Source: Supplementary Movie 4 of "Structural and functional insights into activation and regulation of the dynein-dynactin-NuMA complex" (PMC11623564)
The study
The authors mix purified proteins, without cells, to test how human NuMA, a large mitotic protein, works with the motor dynein, its cofactor dynactin and microtubules.

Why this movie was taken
It is part of the tests of how NuMA and dynein-dynactin affect microtubule organisation. "DDN 3StoD" means dynein, dynactin and full-length NuMA carrying three serine-to-aspartate changes (S1969D, S1991D, S2047D) that mimic Aurora A phosphorylation; Lis1, a dynein regulator, is also present. Magenta: free-floating Cy3-labelled microtubules made from pig brain tubulin. Cyan: NuMA tagged with mNeonGreen. Other microtubules are fixed to the glass but unlabelled, so not visible; dynein is not shown. TIRF imaging, which shows only what lies close to the glass. Single panel. Exposure 200 ms per frame; the printed clock runs from 00:00 to 02:12, apparently min:s. Scale bar 5 µm.

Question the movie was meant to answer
Does the arrangement of the free microtubules and of the NuMA signal change over time in this mixture, and if so how?

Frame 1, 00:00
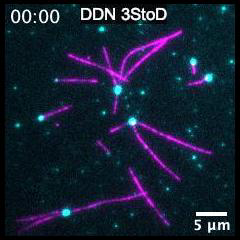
In the spindle, NuMA gathers at microtubule minus ends and works with dynein-dynactin to focus them into poles. Here that machinery is rebuilt from purified proteins. Dynein, activated by dynactin with Lis1's help, walks toward minus ends; NuMA can link to the motor and also bind microtubules and self-associate. A motor-NuMA cluster holding one microtubule while walking along another should therefore draw their minus ends together. Unseen microtubules on the glass can serve as tracks, so labelled free ones may be moved as cargo. The experiment asks whether NuMA mimicking Aurora A phosphorylation supports such sorting.

Organisation is already under way at clock zero. NuMA has condensed into a few bright foci among many faint specks, and several foci cap just one end of a single microtubule, as minus-end accumulation would predict, although polarity is not marked. One focus joins three microtubules at their ends, like a small aster. About 5–6 µm away, a larger fan converges roughly 2 µm from another focus, so its gathering looks incomplete. Another focus sits partway along a forked bundle, while a pair of crossing microtubules has no bright NuMA at the crossing. Whether these assemblies will merge cannot yet be told.

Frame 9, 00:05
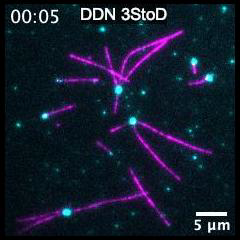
Motor-driven transport is already moving one small assembly, while the large ones hold. The short microtubule capped by a single NuMA focus, left of the fan, slides about 0.5 µm with its cap, after allowing for a slight drift shared by the whole field. Most of the travel falls between 00:01 and 00:03, followed by a near pause. The free end leads and the NuMA end trails; probably dynein in the cap walks along a hidden microtubule on the glass while NuMA grips its cargo, the track setting the direction. In another reconstitution, some NuMA-capped microtubules lay antiparallel on their track and were carried in this way, uncapped end first (PMC11812572).

On the neighbouring horizontal microtubule, a second NuMA particle appears about 2 µm inward of the capped end at 00:04 and closes steadily on it, to within about 0.7 µm by 00:05. It covers roughly 1.5 µm at a little over 1 µm/s, as activated dynein would carry it, and is positioned to add to the end cap. Three successive positions on one line make separate binding events unlikely.

The aster and fan neither merge nor tighten, and the fan's convergence is still offset from its focus.

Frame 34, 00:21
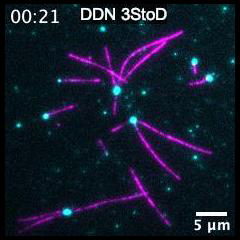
NuMA is now being delivered to the aster's centre. A NuMA particle appears on the curved arm at about 00:15, nearly 6 µm from the focus. It reaches about 3.5 µm by 00:18 and joins the short NuMA tail at the focus by 00:21. The run covers over 4 µm at about 0.7 µm/s, far too directed for diffusion and within dynein's range. Dynein-dynactin is probably carrying NuMA along the arm, so the focus likely sits at the minus ends and grows by such arrivals.

On the crossing pair, another NuMA particle runs about 7 µm along one microtubule between 00:12 and 00:17, straight past the crossing and on toward one end, at about 1.5 µm/s. It vanishes near that end without leaving a cap, so delivery need not mean retention.

The two NuMA spots on the horizontal microtubule have become one stable end cap by 00:07, as delivery predicts. The capped microtubule that slid earlier stays put.

After 00:16 the fan's focus shifts about 0.4 µm sideways, and a faint short microtubule pivots, its NuMA end swinging most, by motor pull or loose tethering. Neither the fan nor the aster becomes more compact.

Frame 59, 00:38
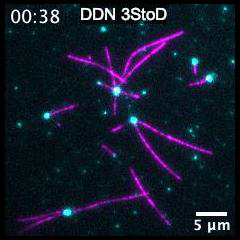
A whole microtubule is now drawn into the fan, probably by dynein, the first recruitment of a new member. The horizontal microtubule with the NuMA cap creeps under 1 µm before 00:30, then slides at about 0.7 µm/s on average. Its uncapped end leads, tilts toward the fan's NuMA focus, reaches it by 00:33 and by 00:38 lies nearly 4 µm beyond. The trailing cap travels about 6.5 µm and is now only 3 µm from the focus.

If the cap marks the minus end, dynein held in the fan's focus would walk toward it and reel the minus end in, the basic step of pole focusing. Sliding, however, began before contact and was fastest then, about 1 µm/s against 0.6 µm/s afterwards. Dynein in the cap or along the filament therefore probably started the move on a hidden glass-bound track, with the focus at most joining in later.

NuMA delivery to the aster continues: a faint particle runs about 7 µm along the curved arm toward the focus between 00:31 and 00:37, at about 1.1 µm/s.

The fan still converges about 2 µm from its focus, and the aster does not tighten. The faint short microtubule shifts about 1 µm while swinging back and forth, which favours loose tethering over steady pulling.

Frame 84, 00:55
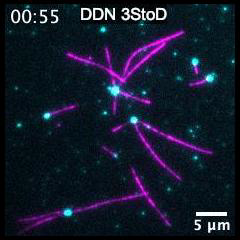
The recruited microtubule's NuMA-capped end keeps approaching the fan's focus, in steps rather than steadily. The microtubule slides just over 1 µm between 00:38 and 00:40, stalls for about 14 s with its cap nearly 2 µm from the focus, then jumps about another 0.9 µm between 00:54 and 00:55. Its uncapped end moves outward by similar amounts, so the whole filament is sliding. The stall probably reflects opposing load, such as attachment to a hidden track or motors pulling the other way.

By 00:55 the cap nearly touches the focus but remains a separate lobe, so the two NuMA pools are clustering, not yet fused. The focus itself shifts about 0.2–0.3 µm toward the cap while the aster's focus stays put. That hints at mutual pulling through the microtubule, though overlapping signals could exaggerate the shift.

The fan's older members still converge about 2 µm away, so gathering stays selective. The aster's straighter arm now serves as a delivery line too: a faint NuMA particle runs about 10 µm along it toward the focus between 00:46 and 00:51, at nearly 2 µm/s, and a brighter one closes from about 3.5 to 2.5 µm of the focus between 00:54 and 00:55.

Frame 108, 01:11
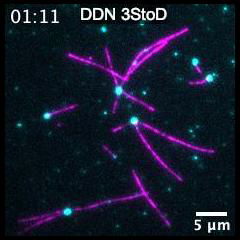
The recruited microtubule's delivery is completed: by 00:57 its NuMA cap is one round body with the fan's focus. Sliding then stops, as expected once the capped end arrives, leaving only a small swing.

From 01:09 the fan starts to be pulled. A bright NuMA particle appears on the upper arm, at a faint NuMA spot that has sat at its bend since the start, and runs about 2.5 µm down the arm toward the convergence by 01:11. In the same second or so the arm's outer tip, still until then, begins sliding outward, about 0.6 µm by 01:11. This opposition is what dynein walking toward minus ends at the convergence would produce if partly held to the glass or a neighbour, although one coincidence does not prove that this particle does the pulling. The two upper arms draw together, the focus shifts about 0.3 µm sideways while the aster's stays put, the left arm follows, and the vertical member bends at the focus, so these parts are probably mechanically linked. Their convergence remains about 2 µm from the focus.

On the forked bundle, a NuMA particle near the crossing at 01:05 runs about 5 µm, with one brief pause, toward that bundle's focus by 01:11, about 0.9 µm/s. Dynein-like transport suggests this focus, too, lies minus-endward.

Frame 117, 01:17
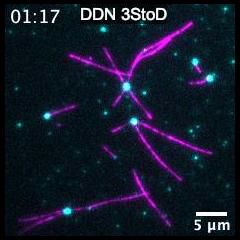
The fan is being towed as a linked unit rather than tightened. Its upper-right arms slide outward about another 1 µm, outer end leading, and the convergence point and NuMA focus follow by about 1 and 1.4 µm, fastest between 01:13 and 01:14, while the aster's focus stays put. Dynein pulling the arms along hidden glass-bound tracks could drive this, though released strain remains possible. The convergence stays nearly 2 µm from the focus.

The NuMA particle on the upper arm completes its run, reaching the convergence by about 01:12 after roughly 5 µm at 1.5 µm/s, which suggests minus ends there. The arms keep sliding after it has arrived, so that particle alone cannot be the motor.

The focus acts as a hinge: the recruited microtubule swings over 20° without changing length. The vertical member now kinks by roughly 60° there, too sharp for one stiff filament, so it is probably two microtubules joined by NuMA. The two upper arms zip together toward their base.

On the forked bundle, the particle advances about 3 µm more by 01:14, then stalls 3.6 µm short of the focus.

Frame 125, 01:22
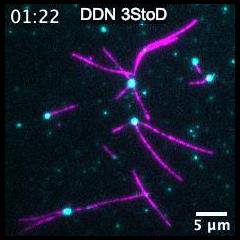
The fan is towed again, this time in a stop-and-go burst: it holds still until 01:20, then its focus moves about 1 µm in roughly 2 s while the aster's focus stays put. The upper-right arms slide outward a similar distance and close into one thick bundle, while the left arm is dragged about 0.6 µm after them.

The small NuMA spot at the arms' bend, in place since the start, stays fixed as the microtubules slide past. It may mark a glass-stuck motor complex: dynein held there would walk toward minus ends at the convergence and drive the arms outward, plus ends leading. Hidden tracks remain an alternative, and the movie now gives evidence that they exist: beyond the aster's straighter arm, a NuMA particle runs about 4 µm at over 1 µm/s between 01:16 and 01:20 where no labelled microtubule lies, probably along an unlabelled one on the glass.

The convergence now lies roughly 1.5 µm from the focus, a first modest tightening, possibly from geometry alone. The recruited microtubule pivots another 12° or so, and the other kink opens beyond 80°, strengthening the case for two microtubules joined at a flexible NuMA hinge. The forked bundle's particle remains stalled.

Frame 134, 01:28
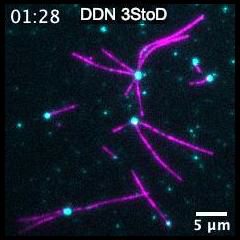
The fan finally focuses into an aster: the gap of about 1.4 µm between its convergence and the NuMA focus nearly closes. The focus travels about 1.6 µm in two bursts, one up to 01:25 and one around 01:26–01:28, while the aster's focus and the left arms' outer tips hold still. NuMA therefore moves up to those arms' inner ends, and the modest tightening noted earlier was a real start.

The upper-right arms slide outward again, by about 1.2 and 2 µm. Their unequal travel, and the separation of their bases into two strands, argue against rigid crosslinking. The NuMA spot at their bend stays fixed, still consistent with an anchored motor. Towing probably drags the focus upward, perhaps helped by dynein in the focus walking toward minus ends. The recruited microtubule pivots 20° or more and remains unjoined to the aster.

On the crossing pair, a NuMA particle that set out from the far end around 01:20 passes the crossing at 01:22 and reaches the opposite end by about 01:26, a run of nearly 10 µm at 1.8 µm/s. It takes the same direction as the earlier run on this microtubule, but now NuMA stays and caps the end, as delivery to a minus end would predict.

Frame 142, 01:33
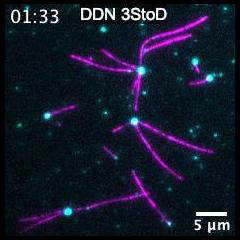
The newly formed aster survives a further tow as one linked unit: its NuMA focus moves about 0.9 µm, mostly between 01:29 and 01:31, then stops, while the neighbouring aster's focus stays put. The left and upper arms still meet at it, so NuMA probably holds their ends firmly enough to bear load.

The upper-right arms instead part along their outer lengths and close together near the focus, sliding outward only about 0.3–0.6 µm. The fixed NuMA spot now sits at a sharp kink in the lower arm, while the upper arm has moved off it. An anchored motor or tether there remains plausible, but its grip seems to have changed partners.

Along the longer left arm, a NuMA particle travels from about 3.5 to 1.8 µm from the focus between 01:30 and 01:33, roughly 0.5 µm/s. Dynein probably carries it, supporting minus ends at the new centre.

The recruited microtubule pivots about 13° without changing length, and its shorter neighbour swings alongside, consistent with flexible hinges. Its free end stays unjoined to the neighbouring aster.

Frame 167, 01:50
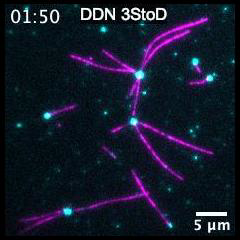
The towed aster loses some of the ground it gained, probably because a strained attachment lets go. From about 01:37 the lower of the two upper-right arms comes off the fixed NuMA spot, and its sharp kink relaxes into a smooth curve by 01:42, while the upper arm's bend also opens. Meanwhile the aster's NuMA focus moves back roughly 0.8 µm toward the neighbouring aster, recoils briefly around 01:44, then returns. The outer tips hardly slide outward, so the straightening arms may push the focus back, a spring-like response that strengthens the case for a tether at the spot.

The left and upper arms stay gathered, so focusing survives reversed load. The recruited microtubule, unchanged in length, is carried to within about 1 µm of the neighbouring focus, with no clear capture.

The NuMA particle that ran in along the longer left arm halts about 1.5 µm from the focus centre. A second joins it at 01:40, nearly doubling its brightness, and the pair persists until about 01:48 before fading, probably by absorption into the focus. The forked bundle's particle steps to about 2.3 µm from its focus by 01:37 and stalls again; it is dimmer but still there at 01:50. Such pauses near foci suggest obstacles or crowding rather than smooth delivery.

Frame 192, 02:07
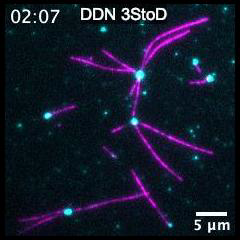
The microtubules have settled into a near standstill. The towed aster's NuMA focus neither slides nor recoils, its left and upper arms stay gathered, and its separation from the neighbouring focus remains about 7.5 µm. This probably reflects a balance between dynein pulling, bent-arm stiffness and surface tethers. Some motors still seem active: a faint NuMA particle that had crept along the neighbouring aster's curved arm covers the last stretch to its focus between 01:51 and 01:52. Fading motor activity therefore looks incomplete at most.

The forked bundle's stalled particle finally ends its long pause: it is last seen at 01:57, slightly closer to that focus, then disappears, by delivery or detachment.

The recruited microtubule still nearly bridges the two foci. If dynein in the neighbouring focus had engaged it productively, walking toward its NuMA-capped end should draw the foci together; their constant spacing argues against that.

The upper arm still bends beside the fixed NuMA spot, so some restraint there probably persists. Between 02:00 and 02:04 NuMA appears briefly at the shorter left arm's outer tip and on the two upper-right arms, mostly for a single frame each and with no inward run resolved. These are probably short-lived bindings.

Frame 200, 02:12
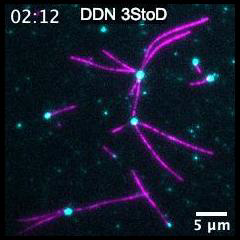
The system ends at its standstill: over these last 5 s no microtubule slides, no NuMA run is resolved, and the two asters' foci remain about 7.5 µm apart. The towed aster keeps its left and upper arms gathered, and the upper-right arms stay bent beside the fixed NuMA spot. Dynein pull is therefore probably still balanced by tethers and microtubule stiffness, though motor run-down would look the same. The recruited microtubule's free end still lies within about 1 µm of the neighbouring focus without being drawn in, and the NuMA cap on the crossing pair persists.

Across the movie, phosphomimetic NuMA with dynein-dynactin and Lis1 does reorganise free microtubules: NuMA is delivered to their ends, a capped microtubule is recruited, and a loose fan becomes a focused aster. Clustering stays local, however, since the asters never merge. Without marked polarity, minus-end focusing is inferred, and without the other NuMA versions alongside, the effect of the mutations cannot be judged here.

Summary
Dynein, activated by dynactin and aided by Lis1, walks toward microtubule minus ends, while NuMA probably links the motor to other microtubules and holds their ends together. At 00:00 NuMA already caps single microtubules, joins three into an aster and sits about 2 µm off a loose fan's convergence. NuMA particles run along microtubules at about 0.5–1.9 µm/s throughout, toward the aster's focus (first from 00:15) and other foci; in other work, dynein with a NuMA fragment averaged about 1.9 µm/s at 30 °C (PMC11812572). From about 00:30 a capped microtubule slides into the fan, stalls for 14 s, and its cap joins the focus by 00:57. From 01:09 the fan's upper-right arm slides outward, starting as a NuMA particle lands on it and runs inward, and until 01:33 the fan is towed in bursts as a linked unit. The gap between convergence and focus nearly closes by 01:28, making a second aster. It slips back about 0.8 µm after 01:37, then settles. By 02:12 microtubule sliding has stopped, perhaps through balanced forces or motor run-down, and the asters remain separate.

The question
Yes, the arrangement changes. The fan, offset from its NuMA focus at 00:00 and 00:38, has gained a microtubule by 01:17 and is a focused aster by 01:33, still gathered at 02:12. NuMA is concentrated in foci from the start. It changes mainly by moving with the microtubules, by particle arrivals, by cap fusion and by a new cap on the crossing pair (absent at 01:17, present at 01:33). The original aster and forked bundle barely change in shape, though both receive NuMA runs. The movie answers the descriptive question clearly, though for one field. It answers the mechanism only partly, because polarity and dynein are unseen, and the fixed microtubules show only where NuMA runs along an unlabelled path. Without other NuMA versions, it cannot show what the phosphomimetic changes do.

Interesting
First, the fan focuses while its upper-right arms slide outward past a NuMA spot that is stationary from the start. Sliding begins within about a second of a NuMA particle landing at that spot and running the opposite way. Surface-held dynein may tow microtubules plus end first and drag the focus to the remaining ends. The motion is clear; the motor's role is moderately likely. Labelling dynein, polarity and the fixed microtubules, or omitting those microtubules, would test this.

Second, the recruited microtubule pivots by over 70° without detaching, and gathered arms stay joined when the focus slips back. NuMA foci may be flexible, load-bearing hinges. Confidence is fairly high for flexibility, lower for NuMA being the linker. Optical trapping of foci, with NuMA lacking its microtubule-binding or self-association regions, would test it.

Third, the two foci end farther apart, about 7.5 µm against 5.6 µm, although the recruited microtubule nearly bridges them. Perhaps dynein in the neighbouring focus never engages it, or tethers outweigh the pull. Confidence is low. Cutting the towing arms by laser, or imaging dynein at the gap, could separate these.

